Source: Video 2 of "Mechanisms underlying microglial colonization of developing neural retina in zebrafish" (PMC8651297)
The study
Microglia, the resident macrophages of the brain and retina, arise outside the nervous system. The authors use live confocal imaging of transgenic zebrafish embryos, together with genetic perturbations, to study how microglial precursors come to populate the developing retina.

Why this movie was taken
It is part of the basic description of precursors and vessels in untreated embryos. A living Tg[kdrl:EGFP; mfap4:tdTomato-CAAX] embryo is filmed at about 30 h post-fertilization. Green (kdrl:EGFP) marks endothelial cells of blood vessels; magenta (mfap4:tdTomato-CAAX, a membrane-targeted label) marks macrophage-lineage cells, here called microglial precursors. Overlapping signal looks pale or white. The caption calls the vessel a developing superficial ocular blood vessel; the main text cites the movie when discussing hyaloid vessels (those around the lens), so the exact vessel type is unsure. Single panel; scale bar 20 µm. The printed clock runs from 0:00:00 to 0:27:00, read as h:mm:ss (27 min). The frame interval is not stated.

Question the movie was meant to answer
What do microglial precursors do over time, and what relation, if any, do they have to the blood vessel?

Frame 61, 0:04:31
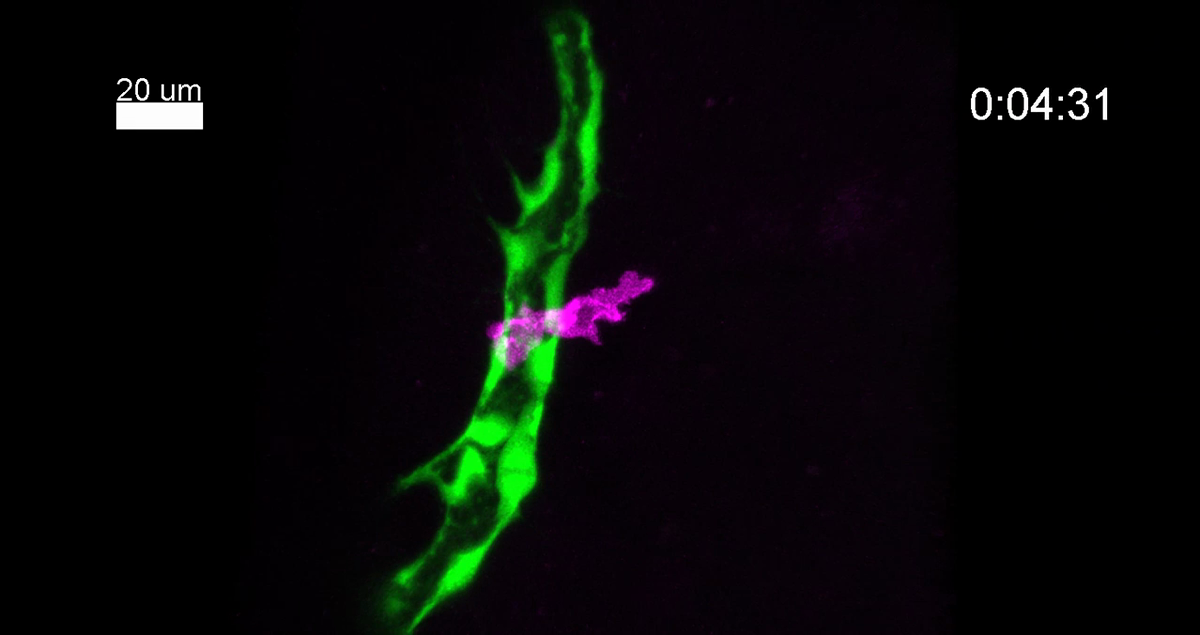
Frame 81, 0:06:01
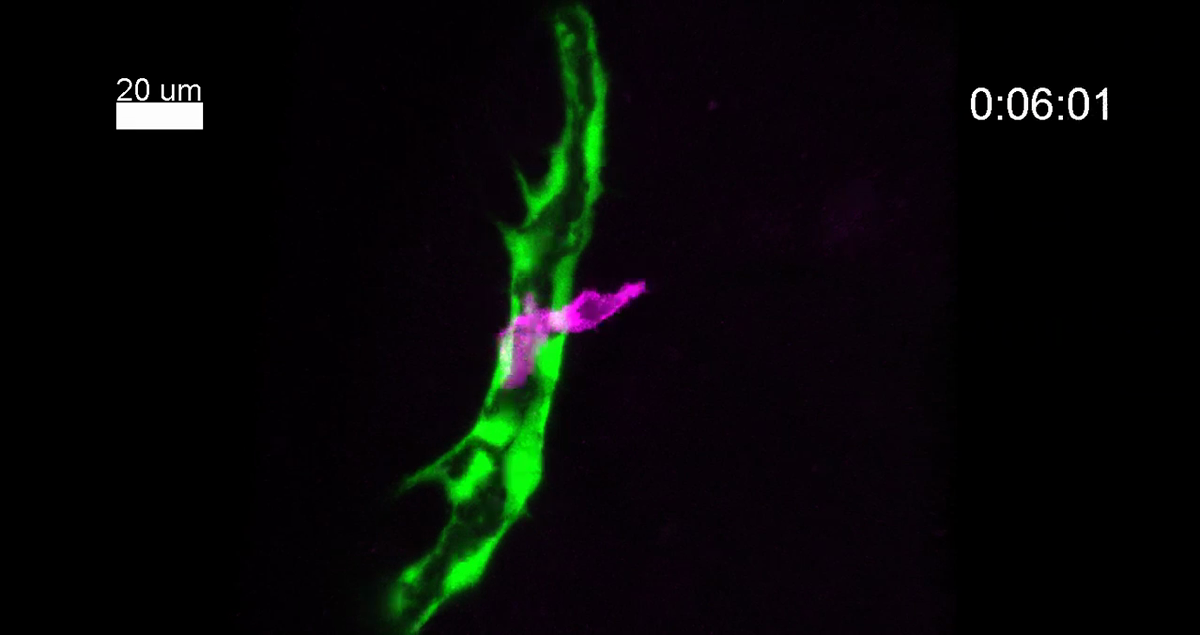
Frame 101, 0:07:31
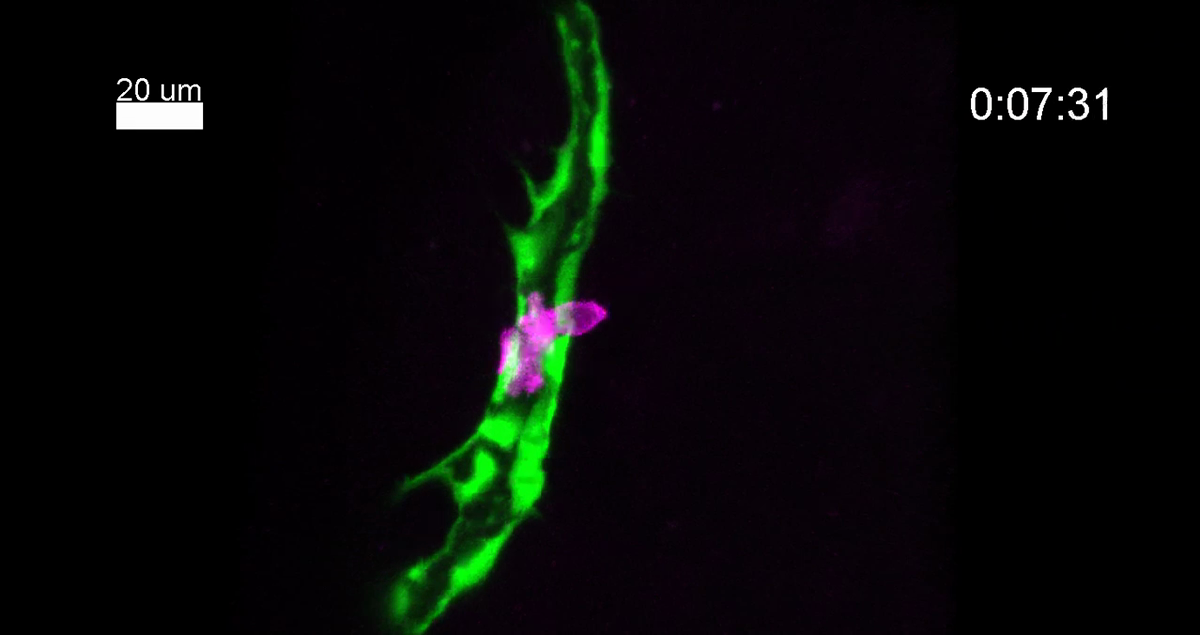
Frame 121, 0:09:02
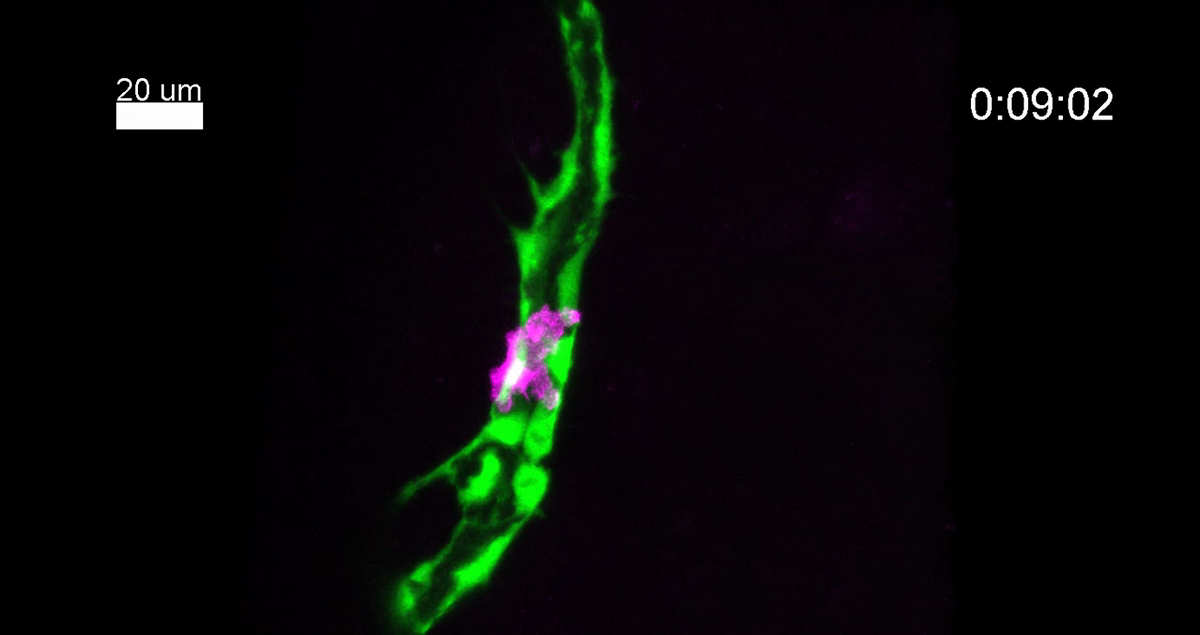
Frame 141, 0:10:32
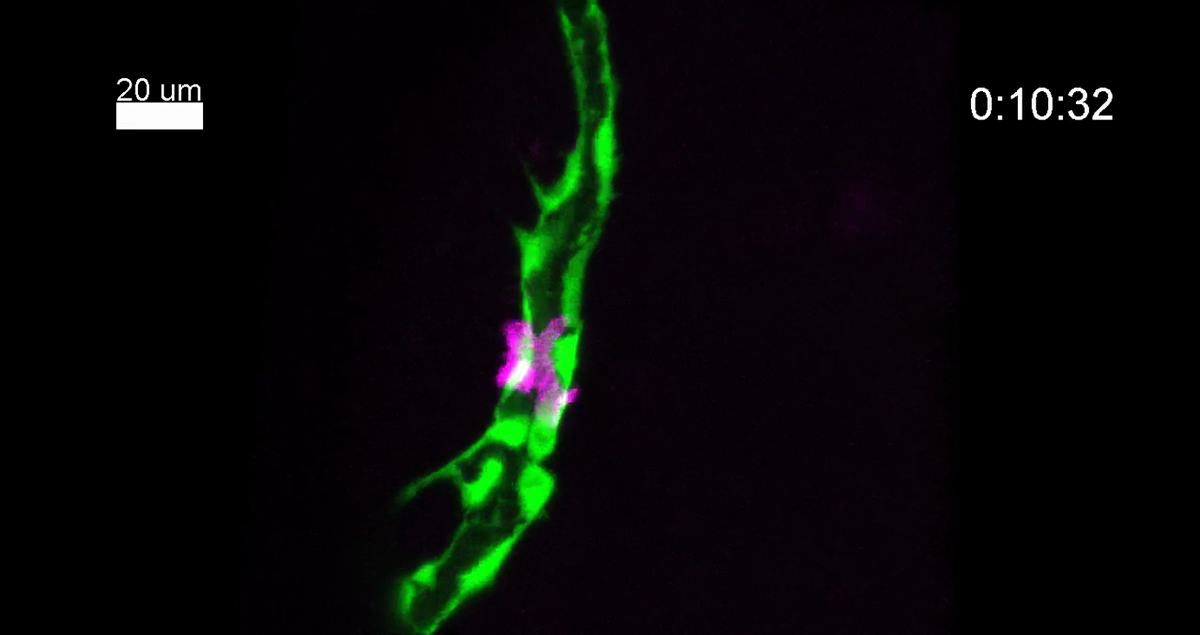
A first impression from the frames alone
A notch in the endothelial wall is revealed where the precursor's narrow bridge had crossed. Seen: from 0:03 to 0:07:31 the precursor's outer arm joins its part over the core through a narrow bridge at one place on the near wall. A small knob remains there at 0:09:02. Once the knob is gone (0:10:32), the wall at that place shows a step or notch. One endothelial segment ends in an inward hook and the next begins with a pointed outer edge. The notch becomes clearer from 0:13:32 and persists to the end. Measured from the branch-point endothelial body, bridge and notch coincide within a few micrometres. Known: leukocytes crossing endothelium are often pinched at a junction. Inference: the precursor may have been held at, or partly threaded through, a junction or gap, and may have exploited or widened it. The notes treat the bridge only as evidence for one cell. The notch may have existed beforehand, hidden by the overlapping membrane, or it may be an ordinary overlap between two cells.

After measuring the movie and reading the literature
Notch in vessel wall predates the immune cell's bridge
A small step in the wall of a growing eye vessel, which seemed to appear where an immune cell's narrow bridge had crossed, was already there in the first image of this one movie and did not widen, so it is probably an ordinary edge between two vessel-lining cells that the immune cell's bright label had covered.

The suggestion was that a microglial precursor, joined across the vessel wall by a narrow bridge, sat in or widened a gap between endothelial cells, leaving a notch that appeared once it moved off. Three decisive tests cannot be run: there is no z-stack, no junction label, and no frame before the precursor reached this site.

What can be tested speaks against it. In the composite, bright magenta covers this stretch of wall until about 0:10, so a step seems to appear afterwards. In the endothelial channel alone the step is present in 18 of 18 measured volumes, including the first: a paler wall segment ends beside a bright endothelial body with a pointed outer lip. The outer step was about 3 px both with the precursor (7 volumes) and without it (11), and the dark pocket was no larger afterwards. Contrast began at 0.60-0.65 and ended at 0.37-0.42.

The spatial match is loose. In all 3 volumes with the narrow bridge, its centre lay 3-4 µm to the thin-end side of the notch and only its edge reached it. Endothelial signal under the bridge was unchanged (189 versus 190 grey levels), and the same measure clearly detects an artificial cut about 0.5 µm wide. The notch is not special: the same wall has 4-6 comparable dips over 116 µm.

Some measurements lean the other way. The outer rim was slightly dimmer in the occupied volumes (133±9) than in the five that followed (145±6), contrast peaked at 0.70 just as the bridge withdrew, and the outline kinked slightly later. These shifts are small, and with a single site time cannot be separated from occupancy. Pinching at an intact junction therefore remains possible, at about 7%.

The best explanation, at about 87%, is an ordinary boundary between two endothelial cells, briefly covered by a precursor lying across it. The step and its timing are seen; that it is a cell boundary is inferred, and its cause is untested. Endothelial cells that slide along each other while keeping their junctions are described in zebrafish (PMC6119192).

The source paper uses the movie only for movement along vessel surfaces; the passages read and Fig. 2 with its three supplements show no notch or crossing. Removing precursors left ocular vessels grossly normal, which does not test single cell edges. Video 3 cannot resolve such steps.

This is an overlay effect on a probably ordinary structure, and merits a low score.

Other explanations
1) The precursor is pinched at, or partly threaded through, an intact junction. For: it is narrowed near the notch; a projection hides depth; slight rim dimming during occupancy. Against: bridge centred off the notch in 3 of 3 volumes, no dip in wall green. About 7%. 2) The precursor made or widened the notch during the movie. For: small late reshaping and the frame 138 contrast peak. Against: present in the first volume, no growth in step or pocket. About 2%. 3) It made the notch before filming. Cannot be excluded, because magenta is already on the site in frame 1; nothing supports it. About 2%. 4) Compression or magenta bleed draws the notch. Against: it persists in the 11 volumes without magenta there. Under 1%. 5) Tension from the endothelial division further down the same wall (about 0:03-0:09) made it. Against: notch already present at 0:00. About 1%.

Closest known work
Nearest opened: PMC6119192 (passages): zebrafish endothelial cells move along each other by junction-based lamellipodia while keeping junctional integrity; same kind of endothelial cell edge; differs in vessel (DLAV), junction reporters, no macrophages. PMC8651297 (opened; source): same movie, reports surface movement along vessels; does not mention the step. PMC4610218 (passages): endothelial division in zebrafish vessels; matches the division further down this vessel, not the notch. PMC3795766 and PMC5493593 (search openings only): eye-vessel pruning and macrophage-endothelium interaction; no such notch in the openings. Nothing is left as new beyond one loose proximity of a precursor to one wall step.

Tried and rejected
Notch appearing or growing (contrast, step, pocket by volume): rejected. Wall loss under the bridge: rejected, with an artificial-cut positive control. Magenta bleed: rejected. Rim break: none, though slightly dimmer while occupied. Uniqueness of the notch: rejected, 4-6 dips on the same wall. Video 3: too coarse. Searches for macrophages at endothelial edges gave no report of the same event. Not possible: z-sections, junction label, pre-contact frame.

